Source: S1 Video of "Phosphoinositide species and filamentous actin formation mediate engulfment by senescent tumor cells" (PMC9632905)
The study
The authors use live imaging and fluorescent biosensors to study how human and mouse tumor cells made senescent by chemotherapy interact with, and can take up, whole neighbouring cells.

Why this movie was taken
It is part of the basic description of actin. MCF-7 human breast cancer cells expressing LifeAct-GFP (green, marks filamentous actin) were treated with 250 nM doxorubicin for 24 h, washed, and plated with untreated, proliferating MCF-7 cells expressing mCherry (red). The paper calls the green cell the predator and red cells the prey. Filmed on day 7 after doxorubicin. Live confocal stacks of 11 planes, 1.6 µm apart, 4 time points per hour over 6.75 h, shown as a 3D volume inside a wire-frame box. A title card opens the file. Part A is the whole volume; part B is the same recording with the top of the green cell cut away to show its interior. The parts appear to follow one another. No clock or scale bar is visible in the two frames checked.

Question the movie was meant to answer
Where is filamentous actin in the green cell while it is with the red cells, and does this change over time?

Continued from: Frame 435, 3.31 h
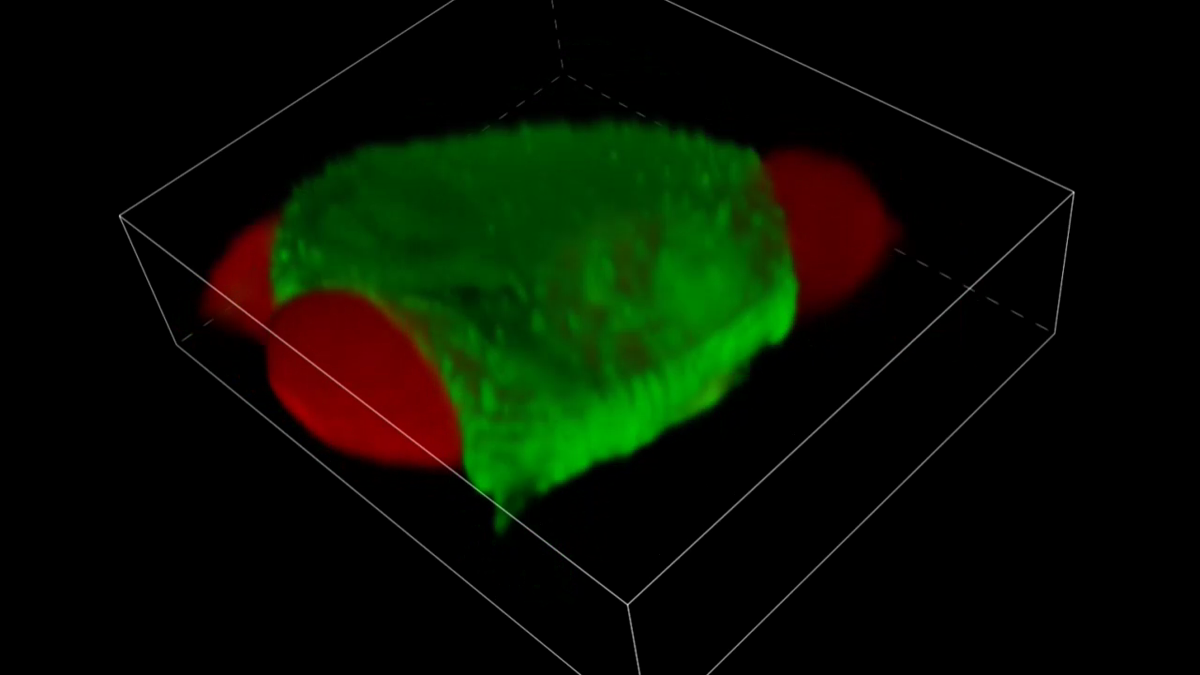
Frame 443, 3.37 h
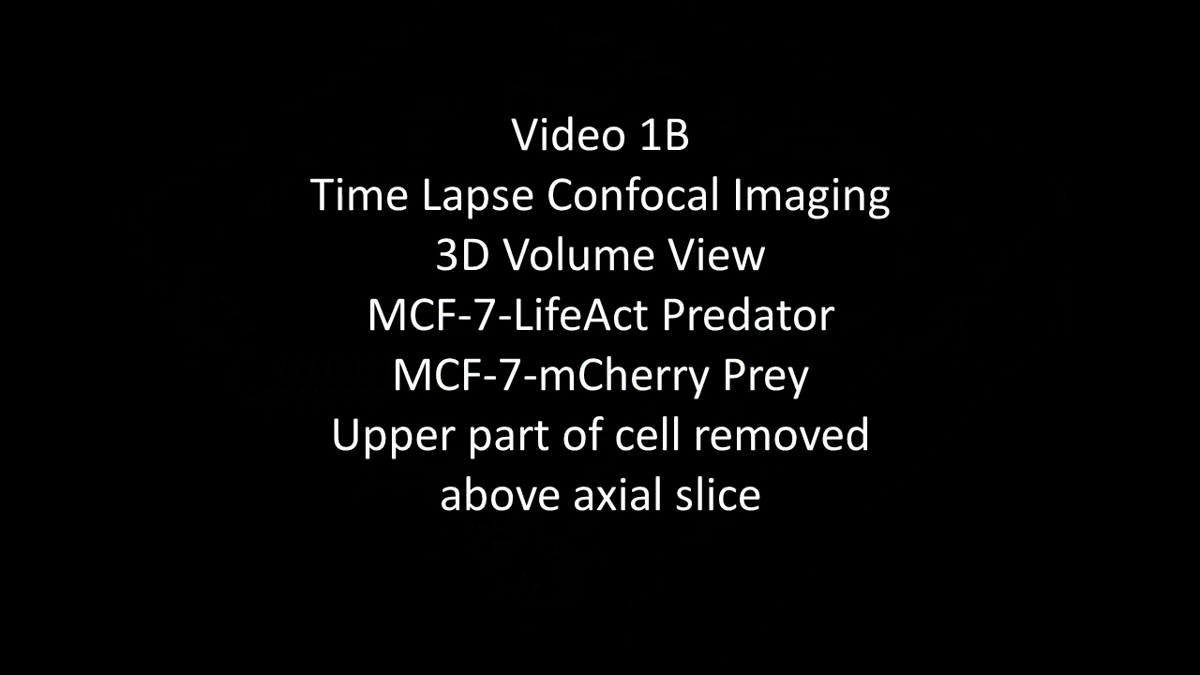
No cell has changed here: the whole-volume view has ended, and this card introduces the same recording with the upper part of the senescent cell removed. Its last visible state is still a thick LifeAct rim over the middle neighbour, with the other neighbours largely exposed. The next cells shown should return to the start, so any apparent reversal will be replay, not release of a neighbour. If the first part already ran the full 6.75 h, the labels are not real elapsed times, and the covering was probably slower than they imply.

The cutaway can test what the outer surface hid. If the senescent cell has enclosed the middle neighbour, mCherry should lie inside its outline, bounded on all sides by senescent cytoplasm, with or without a LifeAct ring, because actin may leave a closed vacuole. If it has only climbed over, the mCherry should stay open to the outside at some level. One slice plane cannot exclude an opening below it.

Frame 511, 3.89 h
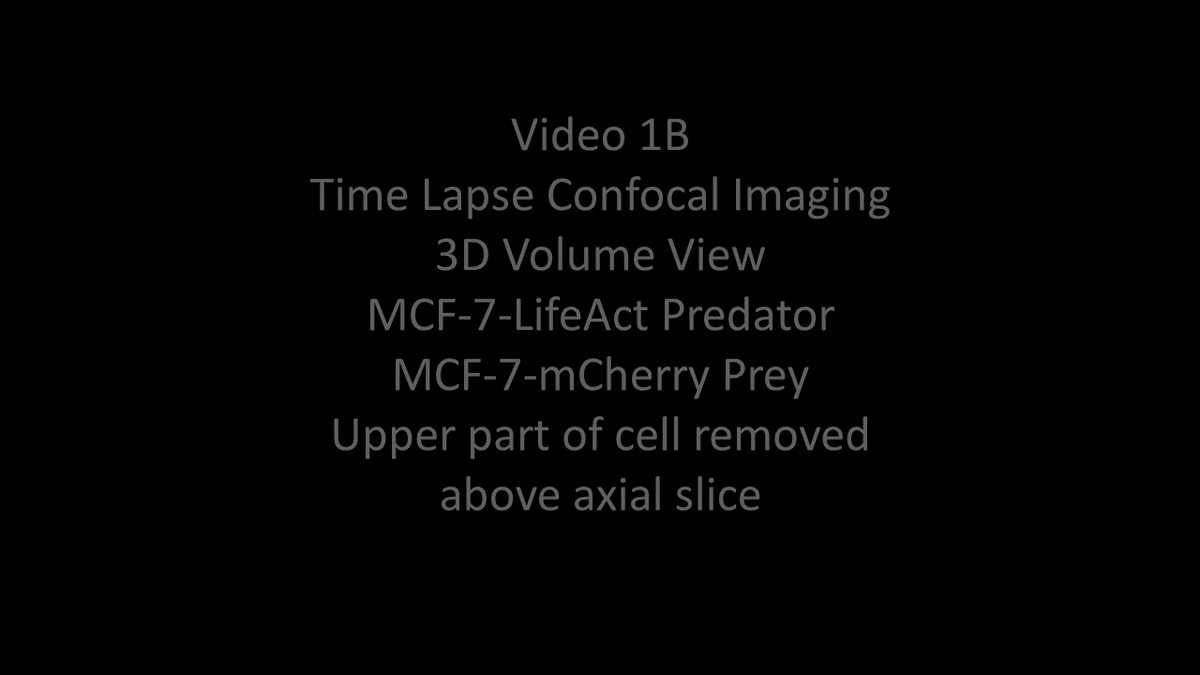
No cell is in view, so neither the senescent cell nor its neighbours can be said to have changed; the card for the cutaway is only fading out, and this stretch of the label is not time the cells lived through.

When the cut view opens, the senescent cell's cortex should appear in section as a LifeAct outline around a dimmer interior. That will help judge the earlier internal mCherry oval, which I thought was probably part of a neighbour lying under the cell: mCherry inside the outline at the cut level would favour enclosure or a deep indentation, whereas mCherry absent there would fit a neighbour lying lower down or over the removed top. Early fade-in brightening should again not be read as actin assembly.

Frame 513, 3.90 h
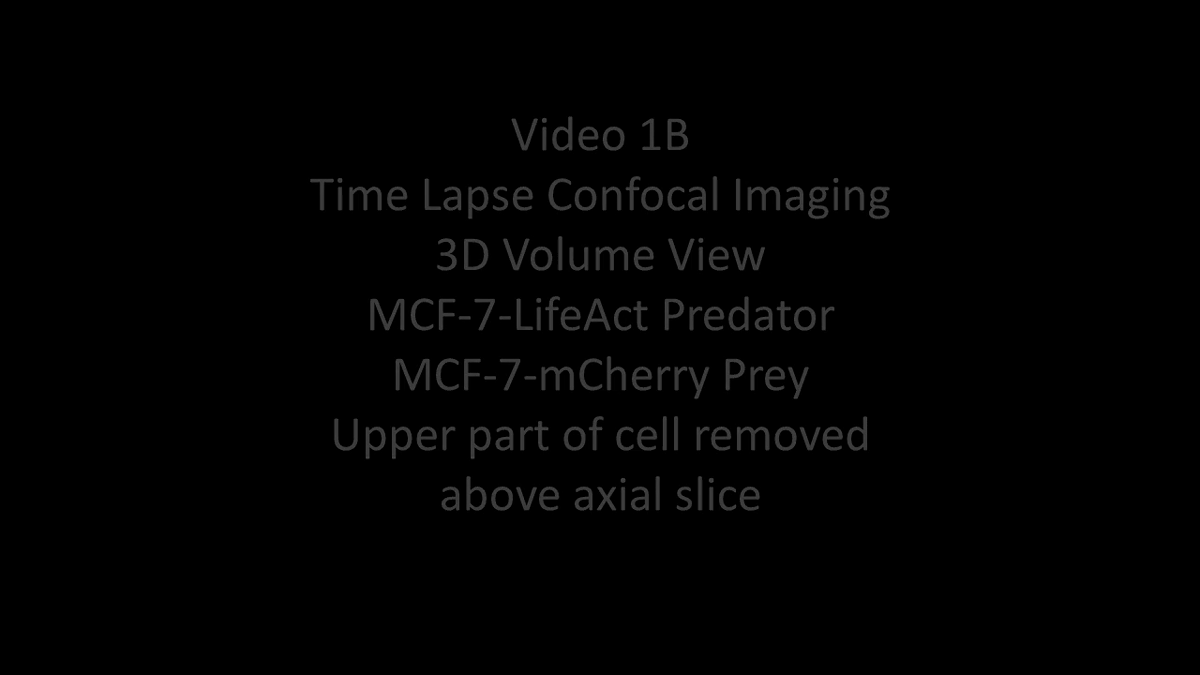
The cells are still hidden behind the fading card, so this interval adds nothing about the senescent cell's actin or its neighbours. The question of whether the middle neighbour was enclosed or only covered stays where the whole-volume view left it: a thick LifeAct rim had spread over that neighbour, but its underside was never seen.

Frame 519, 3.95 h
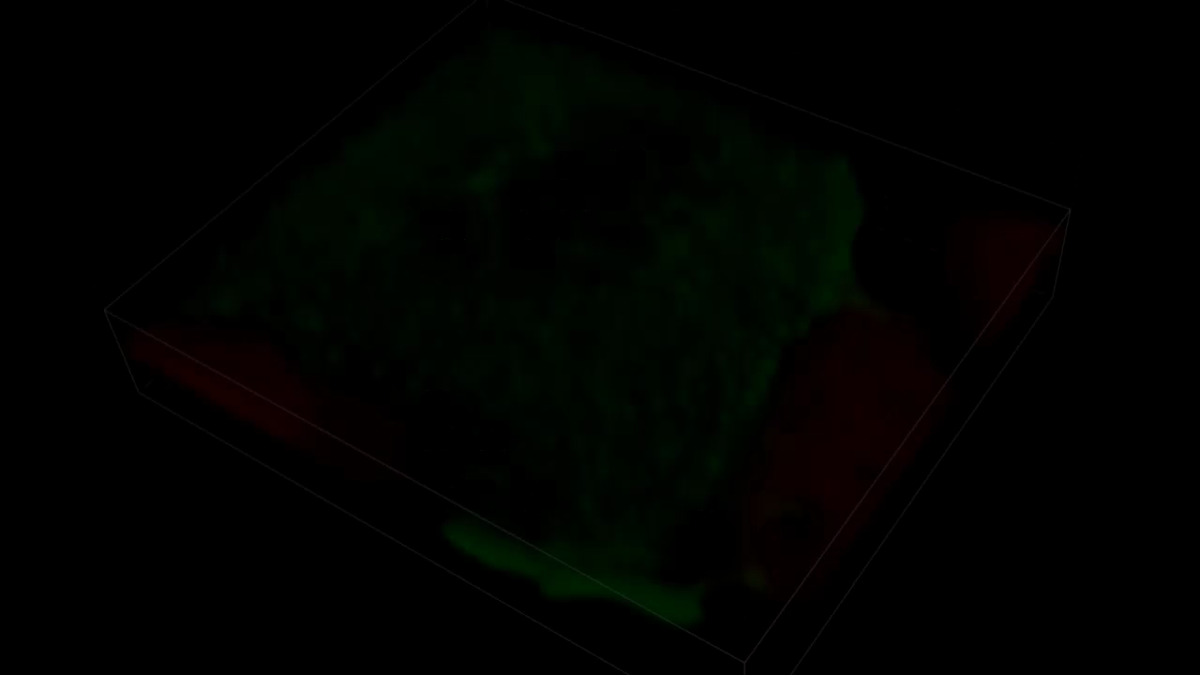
The senescent cell is back at its starting state, before it spread over the middle neighbour. The large mCherry neighbour, the one later covered, again lies along its flank with the row of actin puncta and a dark gap between them, touching at one end, and the strong LifeAct band again marks the far margin. This is replay, so no covered neighbour has been released, and the brightening is fade-in.

The interior is not open yet. I expected a LifeAct outline around a dimmer centre, but puncta still cover most of the cell, as on the intact upper surface. The volume is drawn at reduced height, so the cut is in place; the spread senescent cell is simply low enough to lie beneath it. The dark area near the top was also present in the whole view, so it is a feature of the intact cell and not exposed cytoplasm. No mCherry shows inside the outline, which fits neighbours starting outside the cell, though deeper material could still be hidden.

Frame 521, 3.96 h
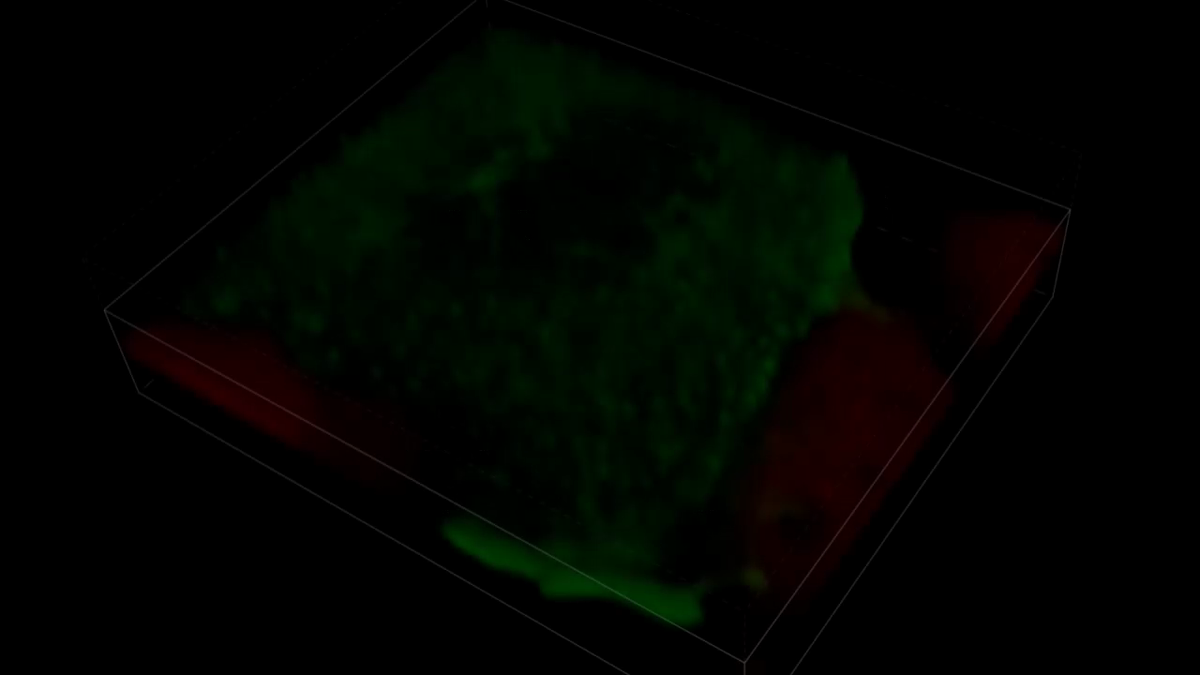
The senescent cell and its neighbours have not moved: this is still the replayed first time point, and LifeAct and mCherry brighten together with every outline in place, so no actin has assembled.

The clearer signal shows that the senescent cell's surface puncta, short ridges and flank-facing dots remain much as they were in the whole view. The cut therefore removes essentially nothing here, because the spread cell is thinner than the height that is kept. The dim upper area, crossed by a few LifeAct strands, is part of the intact surface view and probably reflects thin cortical actin, perhaps over the nucleus. The gap along the large neighbour also persists, with mixed signal only at its ends and beside its vacuole-like hole. This again supports local contact without a continuous actin cup at the start, and leaves later enclosure untested.

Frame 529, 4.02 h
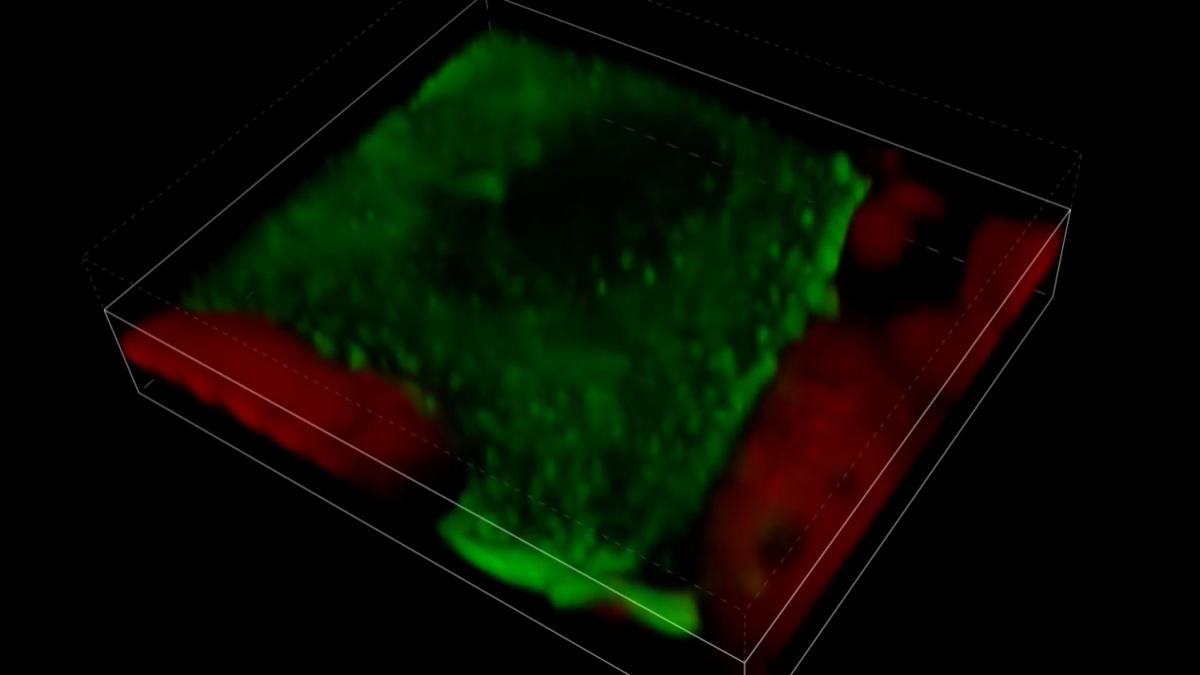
The neighbours again come into closer contact with the senescent cell in the replayed first step; afterwards the cells only brighten with the fade-in. One neighbour reaches farther along the flank, where LifeAct puncta and a small mixed patch border it. Across the cell, the puncta facing the large neighbour line up into a partly continuous ridge. Patchy branched or junctional actin at contacts would explain this better than a closing cup. Each time point is held and then replaced, so the jump by itself says little about speed, and focus drift cannot be excluded.

The thick marginal band widens into a sheet with mCherry at its rim, which suggests overlap there. No sizeable mCherry body shows within the senescent cell's outline, so early enclosure still has no support.

The dim upper area now has a clearer oval outline, with puncta along part of it. Because the cell still lies below the cut, this is not exposed interior; the nucleus, which LifeAct poorly labels, lying beneath a thin cortex would look like this, as would sparse cortex alone.

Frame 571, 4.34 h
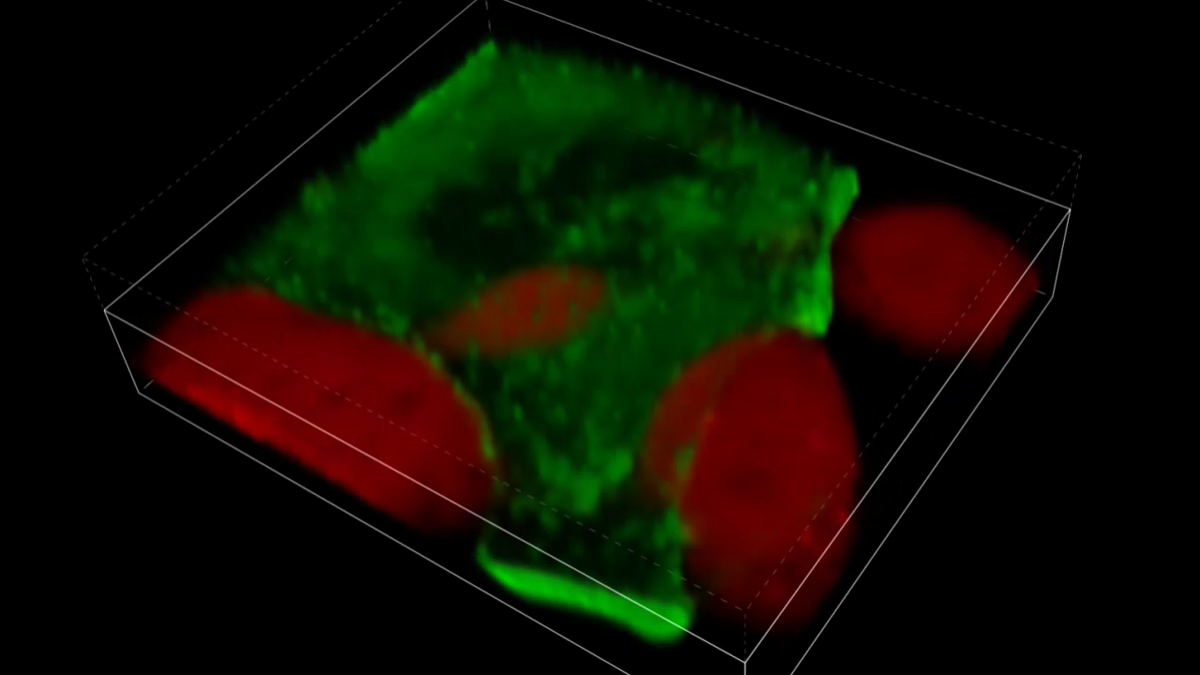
The replay again shows the proliferating neighbours rounding into compact bodies against the senescent cell. The change accumulates over three time points by steps of similar overall size: the neighbour on the opposite flank stands taller, the senescent margin becomes more concave and mCherry widens behind the beaded LifeAct line at the large neighbour. The two cells therefore overlap there, with patchy actin at the boundary rather than a closed cup, while thick actin persists at the wedge between neighbours and along the foot. Focus drift may still exaggerate the gain in height.

Several faint mCherry patches appear inside the senescent outline, then mostly give way to the same oval as before. The cut has not yet reached the cell's upper surface, so the oval is still seen with that surface in place. LifeAct speckles across it suggest it is deeper, and its taper toward the nearby flank neighbour hints at a lobe pushed under or into the senescent cell. No distinct actin ring encloses it. The dim upper area breaks up as LifeAct appears across it, weakening its reading as simply the nucleus.

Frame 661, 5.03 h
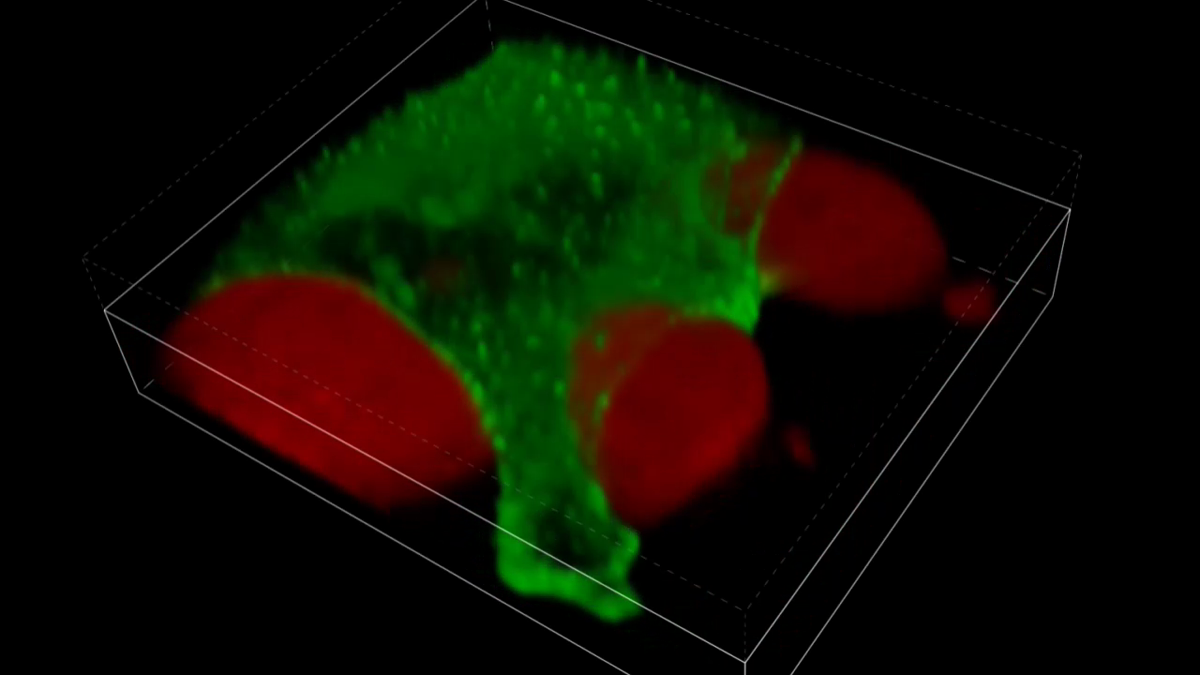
The senescent cell remodels around the middle neighbour, the same cell I called the large one in the opening frames, narrowing into a stalk while that neighbour draws in a tail and rounds up. Their overlap broadens for one time point, shrinks, then widens again behind a beaded LifeAct line, mainly around 4.8–4.9 h. LifeAct puncta lying across the covered mCherry fit a thin senescent margin climbing over it, although the neighbour could also push underneath.

The farther neighbour gains a similar overlap over the last two time points. Thick actin persists in the wedge between these cells, while the stalk's foot changes from a smooth band to a rim around a dimmer centre, probably as contractile tension and adhesion are rebalanced.

The internal oval disappears at the next time point and fainter patches come and go elsewhere, arguing against one stably enclosed cell. Puncta still cover the senescent cell, because its surface remains below the cut; no clear interior is exposed and no closed LifeAct ring is visible.

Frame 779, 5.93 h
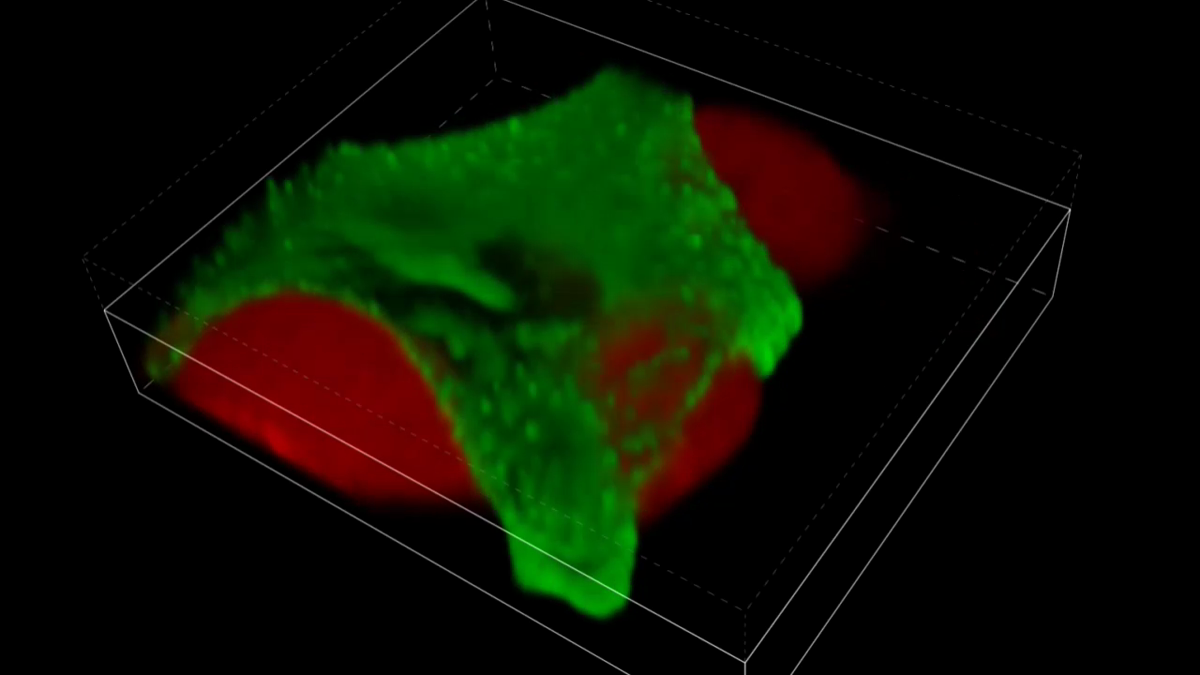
The senescent cell spreads over the middle neighbour again in this replay: from about 5.15 h the beaded LifeAct line moves outward and the exposed mCherry shrinks to a crescent, while the neighbour's outer edge shifts little. By the end, LifeAct streaks cross the covered part and its mCherry dims, as expected if actin-bearing cortex thickens above it. The wedge beside it grows into a dense, ribbed lobe, and the stalk's foot fills in. Branched actin assembly probably extends both, while contraction may draw in the cell's back edge, which becomes concave.

The farther neighbour is not progressively covered. Its overlap broadens faintly, then mostly disappears, and a lobe beyond it comes and goes. A small LifeAct loop with mCherry inside appears at the outer end of the neighbour on the opposite flank, perhaps a local wrapping protrusion or the senescent edge overlying another cell.

Folds now border a deepening dark hollow within the senescent cell, with faint mCherry in it at the end. The same hollow and folds were present in the whole view, so this is a dip in the surface, perhaps beside a neighbour pressed up from below, and not interior opened by the cut. No closed LifeAct ring surrounds the middle neighbour.

